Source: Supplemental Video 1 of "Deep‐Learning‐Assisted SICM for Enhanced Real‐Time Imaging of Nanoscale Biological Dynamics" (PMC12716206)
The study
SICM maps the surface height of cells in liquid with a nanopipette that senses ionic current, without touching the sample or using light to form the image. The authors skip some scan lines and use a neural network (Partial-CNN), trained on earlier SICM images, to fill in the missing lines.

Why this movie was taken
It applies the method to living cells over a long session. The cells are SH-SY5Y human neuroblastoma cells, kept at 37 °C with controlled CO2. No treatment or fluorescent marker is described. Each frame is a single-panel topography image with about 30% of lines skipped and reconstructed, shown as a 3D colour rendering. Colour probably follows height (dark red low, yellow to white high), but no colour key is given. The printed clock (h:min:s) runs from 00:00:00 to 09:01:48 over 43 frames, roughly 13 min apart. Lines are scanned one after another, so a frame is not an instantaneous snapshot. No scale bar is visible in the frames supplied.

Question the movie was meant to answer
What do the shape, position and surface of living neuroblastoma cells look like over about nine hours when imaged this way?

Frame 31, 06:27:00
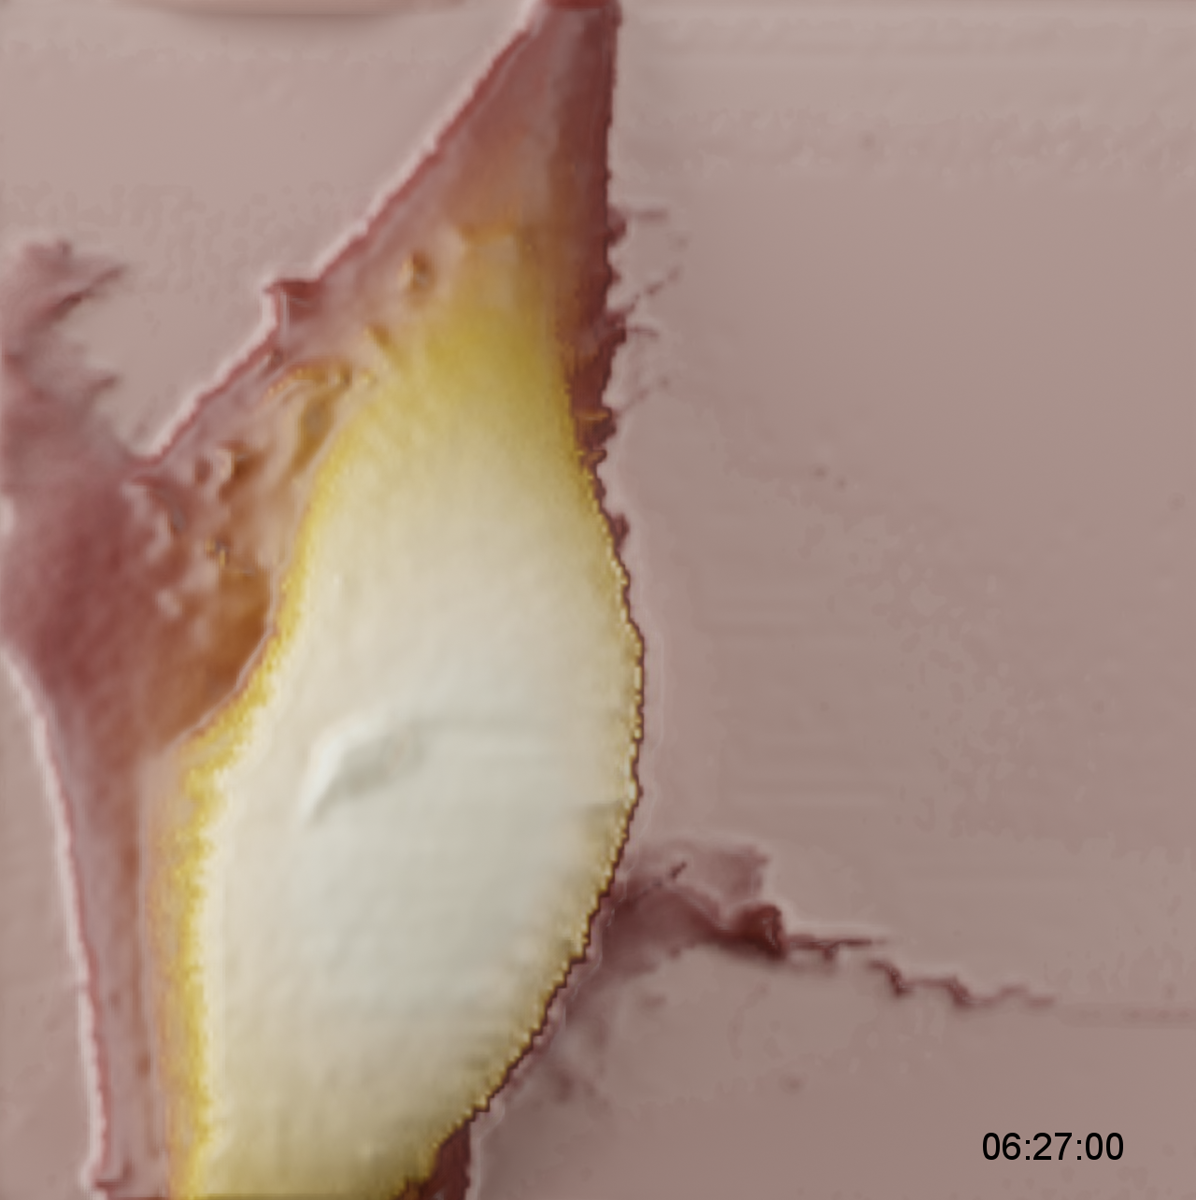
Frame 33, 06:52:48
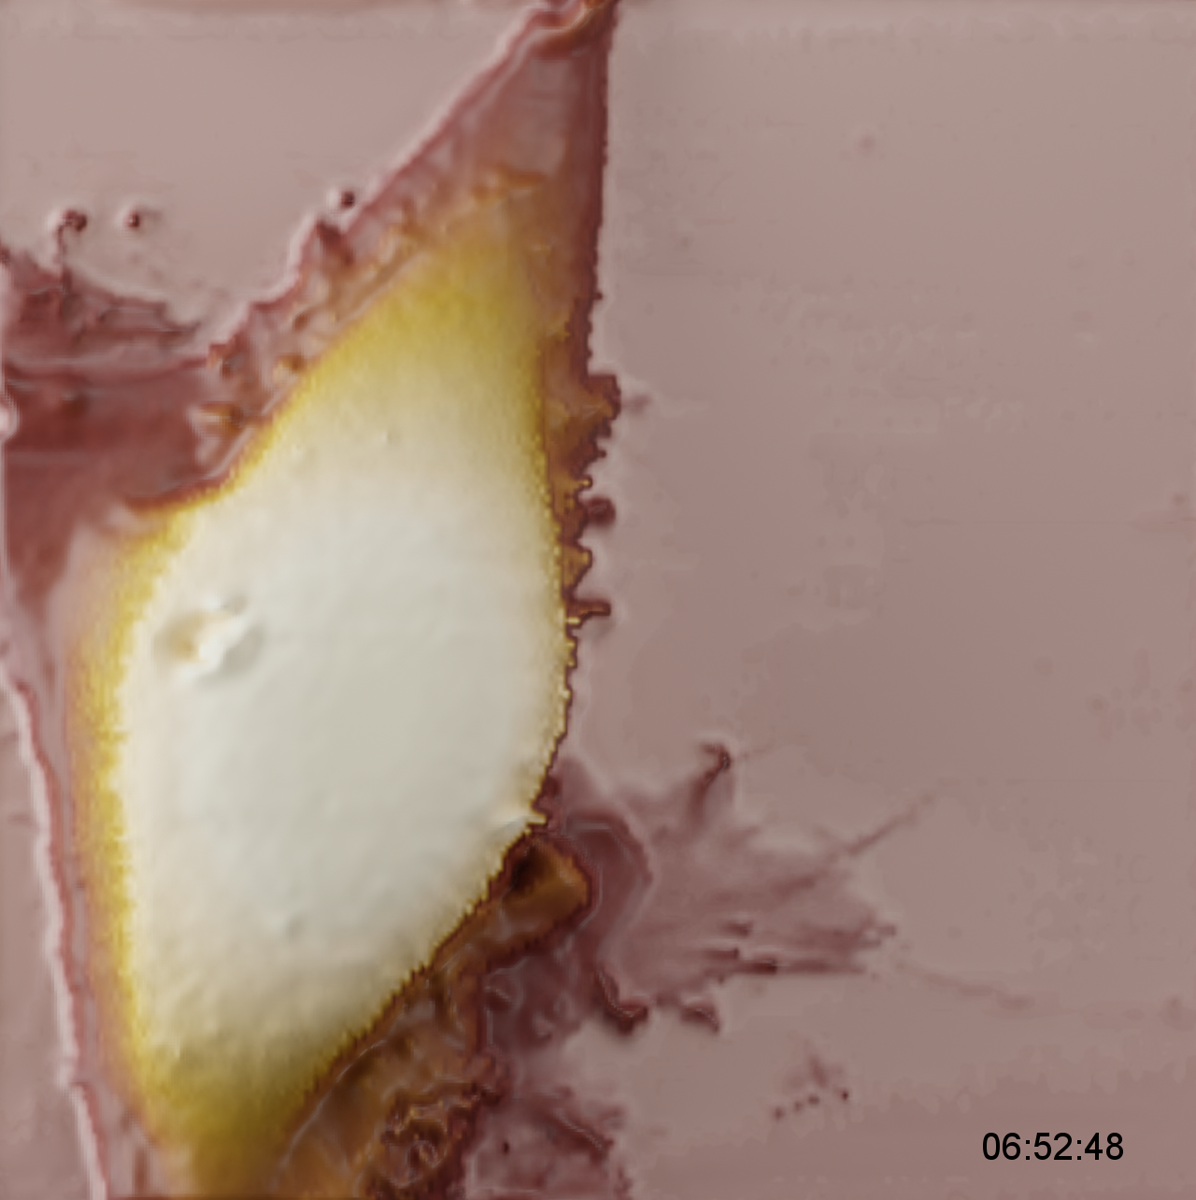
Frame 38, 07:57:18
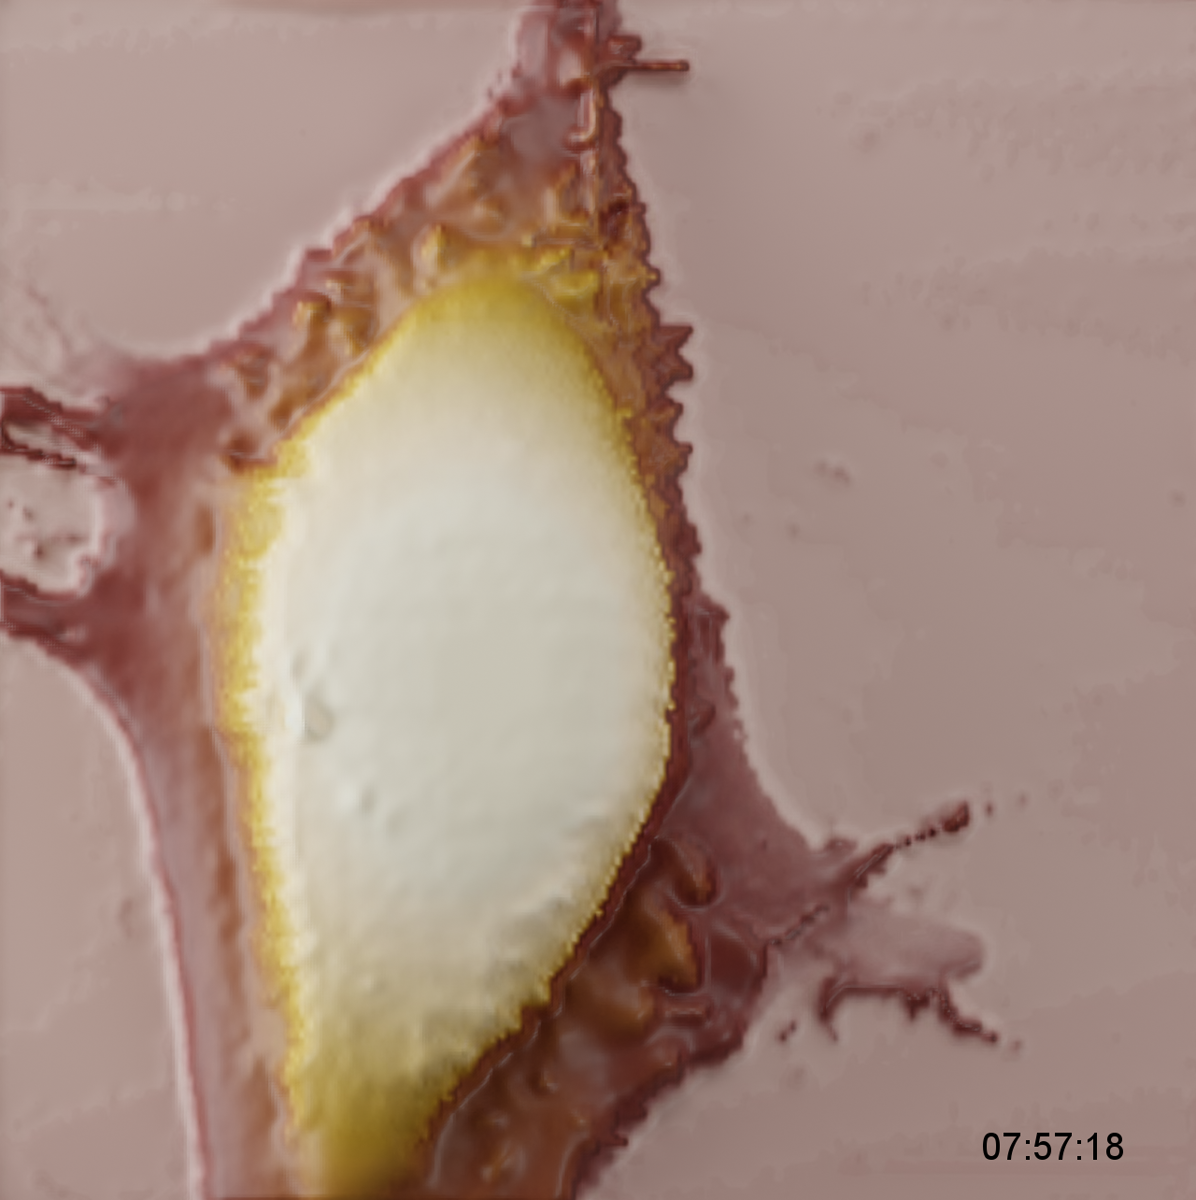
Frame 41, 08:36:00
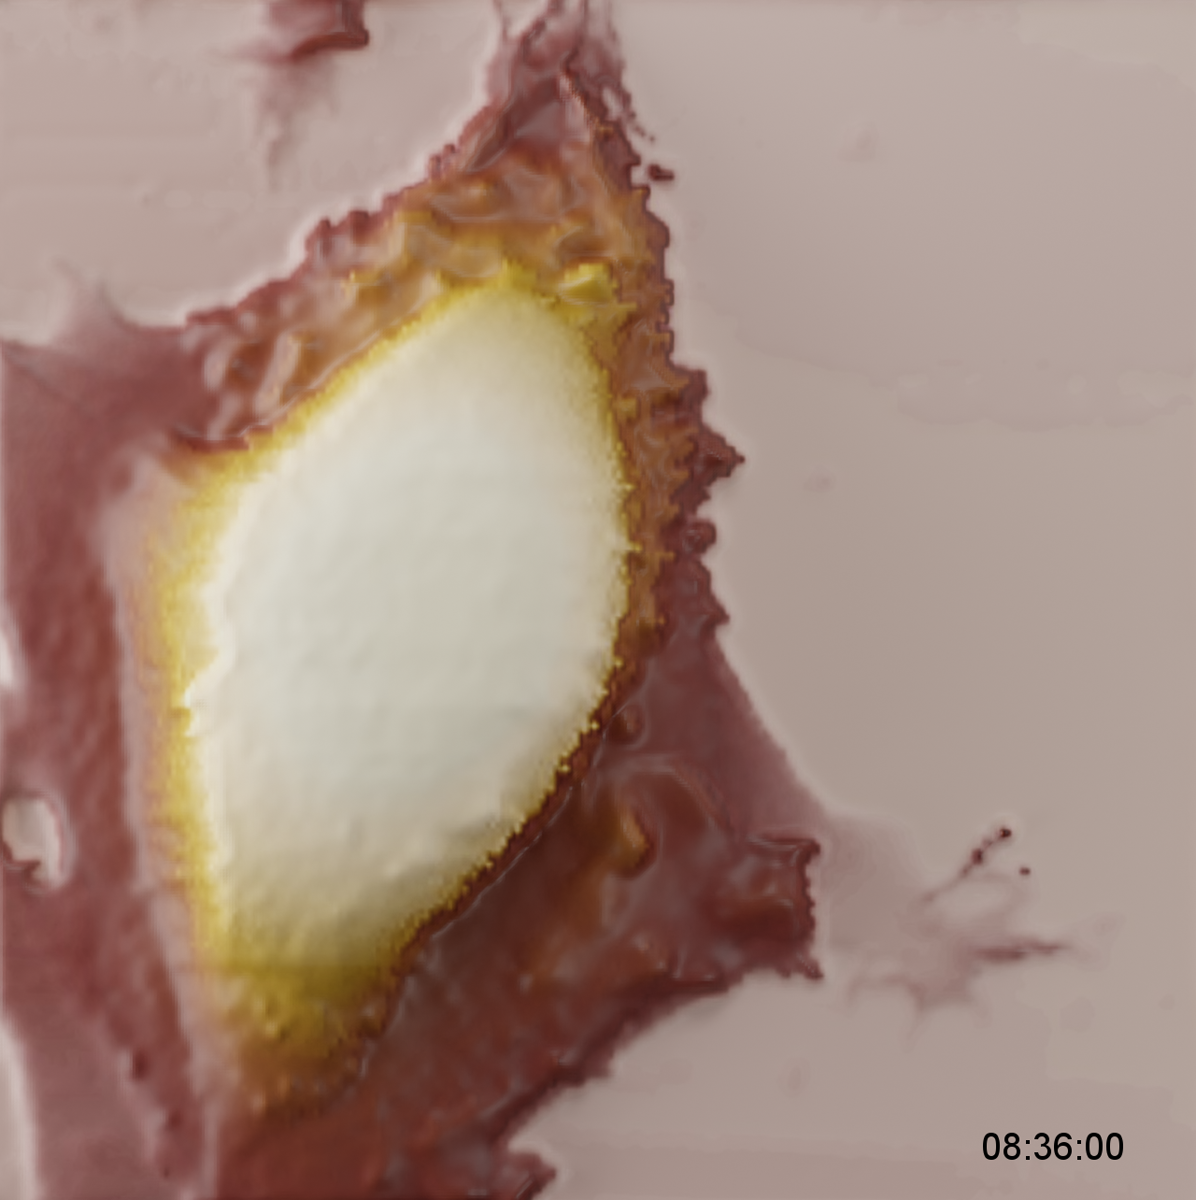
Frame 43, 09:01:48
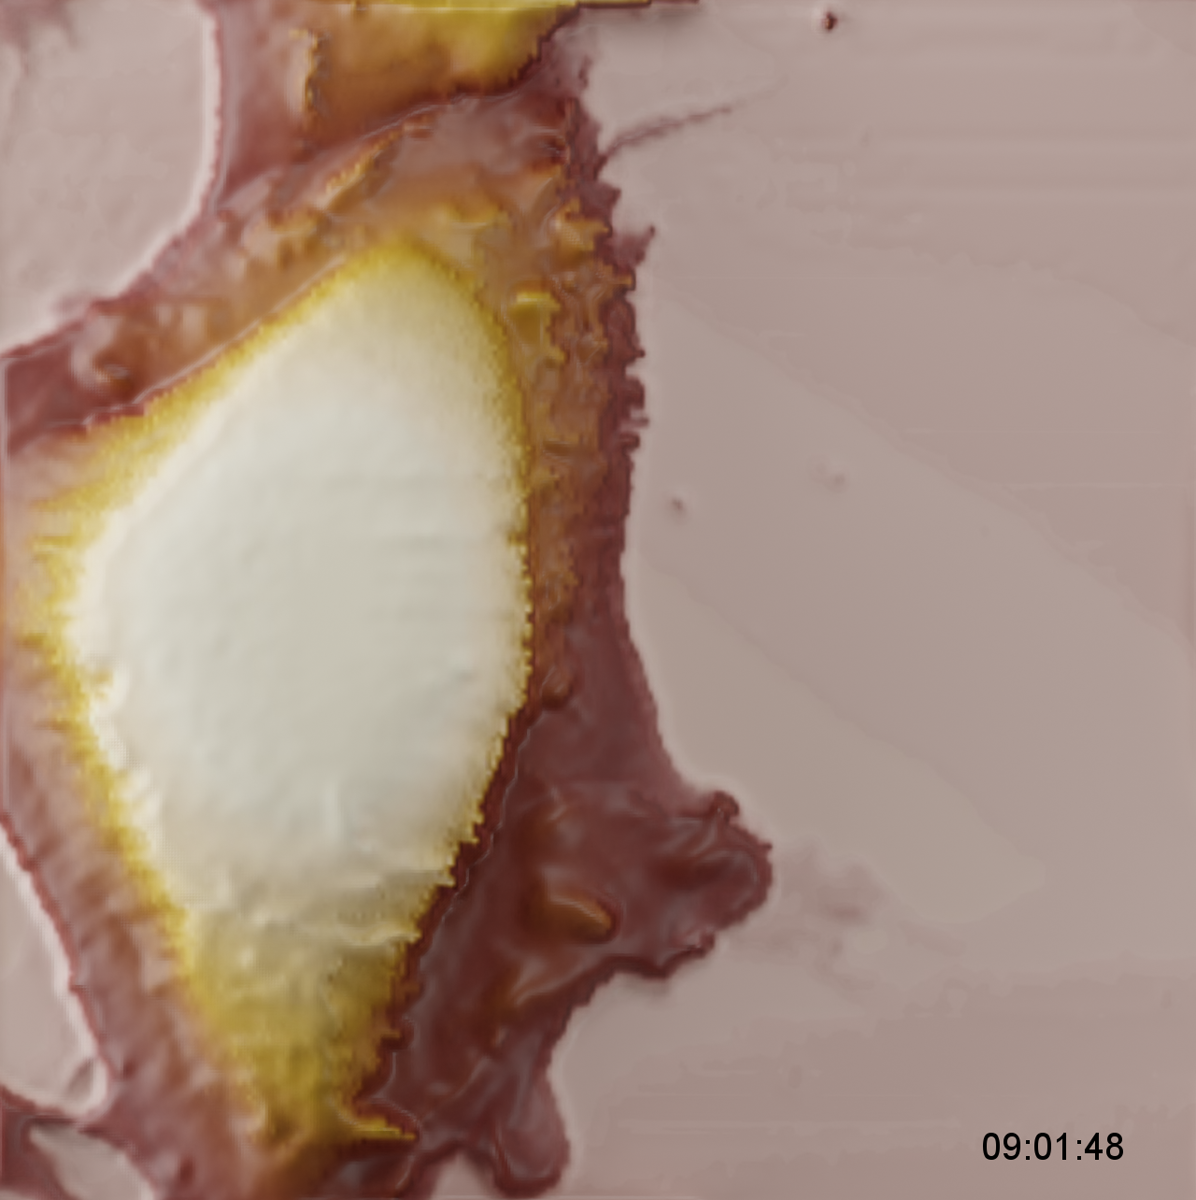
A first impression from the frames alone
The thin fronts on opposite flanks seem to alternate: when one is long, the other is often collapsed. Seen: at 07:18 the competing fan is a stub while the sheet's arm is solid. At 07:44 the fan is long and the sheet is frayed. At 08:10 the fan is broad and the sheet is a spiky stub. At 08:23 and 08:36 the fan is a faint smear while the sheet has regrown. Exceptions: at 07:05 both are present, at 07:57 both are intermediate, and the fan's thick base can grow whatever the sheet does. Established: migrating cells can couple distant protrusions through membrane tension, limited actin regulators or contractility. Inference: the thin leading edges may share a limited resource and alternate, while the thick bases follow a slower process. This refines the notes' reading that both margins can spread at once. There are only a few cycles, sampled every 13 min.

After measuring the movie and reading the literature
Do opposite cell edges take turns? Not established
Over the last two hours of this height movie of one nerve-tumour cell, thin sheets on both sides grow and shrink, but ten usable images are too few, and the measurements too dependent on threshold, to show that one shrinks because the other grows.

What this claim needs cannot be done here: raw heights, scans every minute or two, other cells, and the whole left arm in view. There is one cell in one movie, with ten independent late images. The attempt to repeat it in frames 23-32 failed because my outline included bare floor.

A migrating cell throws out thin sheets that grow and pull back. The fluctuations the reader saw are real: the right-hand fan is a stub at 07:18, and the left arm is frayed at 07:44 and a spiky stub at 08:10. By eye about four or five of ten images show opposite states, and four show both extended, including 07:31, which the reader was not shown. The frame stamped 08:48 copies 08:36.

The turn-taking is not established. Left area and right thin-fan area are weakly negative and never significant (rho -0.01 to -0.30). In a window of equal width, 3-5 of 8 steps go in opposite directions, about what chance gives. Whether the fan is longer when the left arm is collapsed depends on threshold: p 0.18, 0.11 and 0.02 for reach, and 0.22, 0.16 and 0.16 for thin area. The strict mask giving 0.02 cuts off fans that are plainly visible, so I discount it, but it counts against my reading. So does the late decline of the thin fan while the left sheet broadens, and the 08:36 fan, which I first overstated as long: it stays connected only at the loosest threshold.

Framing flatters the pattern. The left margin is 88-131 px in frames 33-36 but 169-266 px in frames 37-40. The 08:10 stub is still 184 px, so an arm of that length would earlier have run off the picture and been called solid (inference). The floor colour also lightens late, and the thick base advances over the thin zone.

My preferred explanation, at about 65%, is two irregular and roughly independent fronts over slow spreading. Real coupling keeps about 22%: with ten images a correlation of -0.6 would be missed more often than found. Tension, Rac and contractility are untested.

The paper does not report it. I viewed all six image files and read the supplement's text; Fig 3e stops before these frames, and the authors say ruffling needs 1-5 min sampling. Antiphase lamellipodia are described in melanoma cells (PMC5436877), and protrusions that come and go in all directions are ordinary (PMC3914813). If true, only the cell type and geometry would be new.

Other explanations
1. Real short-term reciprocal coupling, by membrane tension, shared Rac/Rho pools or contractility (about 22%). FOR: 4-5 of 10 images fit, the late decline of the thin fan fits, the strictest threshold gives p 0.01-0.02. AGAINST: not robust to threshold, 4 of 10 images show both extended, no common-window test is significant. No tension, Rac or actin measurement exists, so mechanism is wholly untested; power is low.
2. Neighbouring cells or strands outside the field drive the left arm (about 8%, untestable). FOR: the arm reaches the left border in most frames.
3. Apparent changes mainly from colour rendering and truncation (about 5%). FOR: floor colour drift, variable margin and a duplicated frame. AGAINST: the 07:18 and 08:10 stubs are edge shifts of several micrometres. Line filling is an unlikely cause of shifts this large (Fig 3c,d compare a reconstruction with a full scan on fixed cells), though reconstruction of these live frames was not checked against full scans.

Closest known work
Nearest: PMC5436877 (opened, passages). Melanoma cells on post arrays include a class with two lamellipodia at opposite ends oscillating out of phase, modelled by competition for Rac and Rho with matrix feedback; persistent and random classes also occur. Same: the claimed pattern and one proposed cause. Differs: cell type, substrate, end-to-end geometry and many cells. Left as new if the claim were true: only the cell type and the flank-to-flank geometry with a slow thick base, in one cell.
PMC3914813 (opened, passages): protrusions repeatedly appear and retract in all directions, with noise-driven modelling; matches the favoured explanation. Differs: no opposite-flank test here.
PMC4900667 (opened, passages): in neutrophils membrane tension acts as a long-range inhibitor of other fronts. Same mechanism idea, different cell; no such alternation in the passages read.
PMC3911915 (opened, passages): one neurite branch grows as another withdraws, with a tubulin-resource model. Slower and different structures.
PMC13279283 (not opened, search abstract only): long-range Rac-Rho mutual activation.

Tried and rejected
Three colour thresholds; raw, fractional and common-window left areas; border contact; connected and unconnected fan reach; floor-fitted segmentation, whose tips at frames 33 and 43 followed faint floor lines. The a check reach test mixed connected and unconnected values (frame 41 wrongly 438) and is replaced by a check. Early-frame test (23-32) rejected because its mask took in bare floor. Positive control: thresholds 2.5 and 3.5 find the visible 07:18 fan stub, and a check finds the 08:10 left stub ending 82 px inside the border. The a check low-sheet outline does not measure arm length where it leaves the field. Collapsed left frames were labelled by eye, not blind.

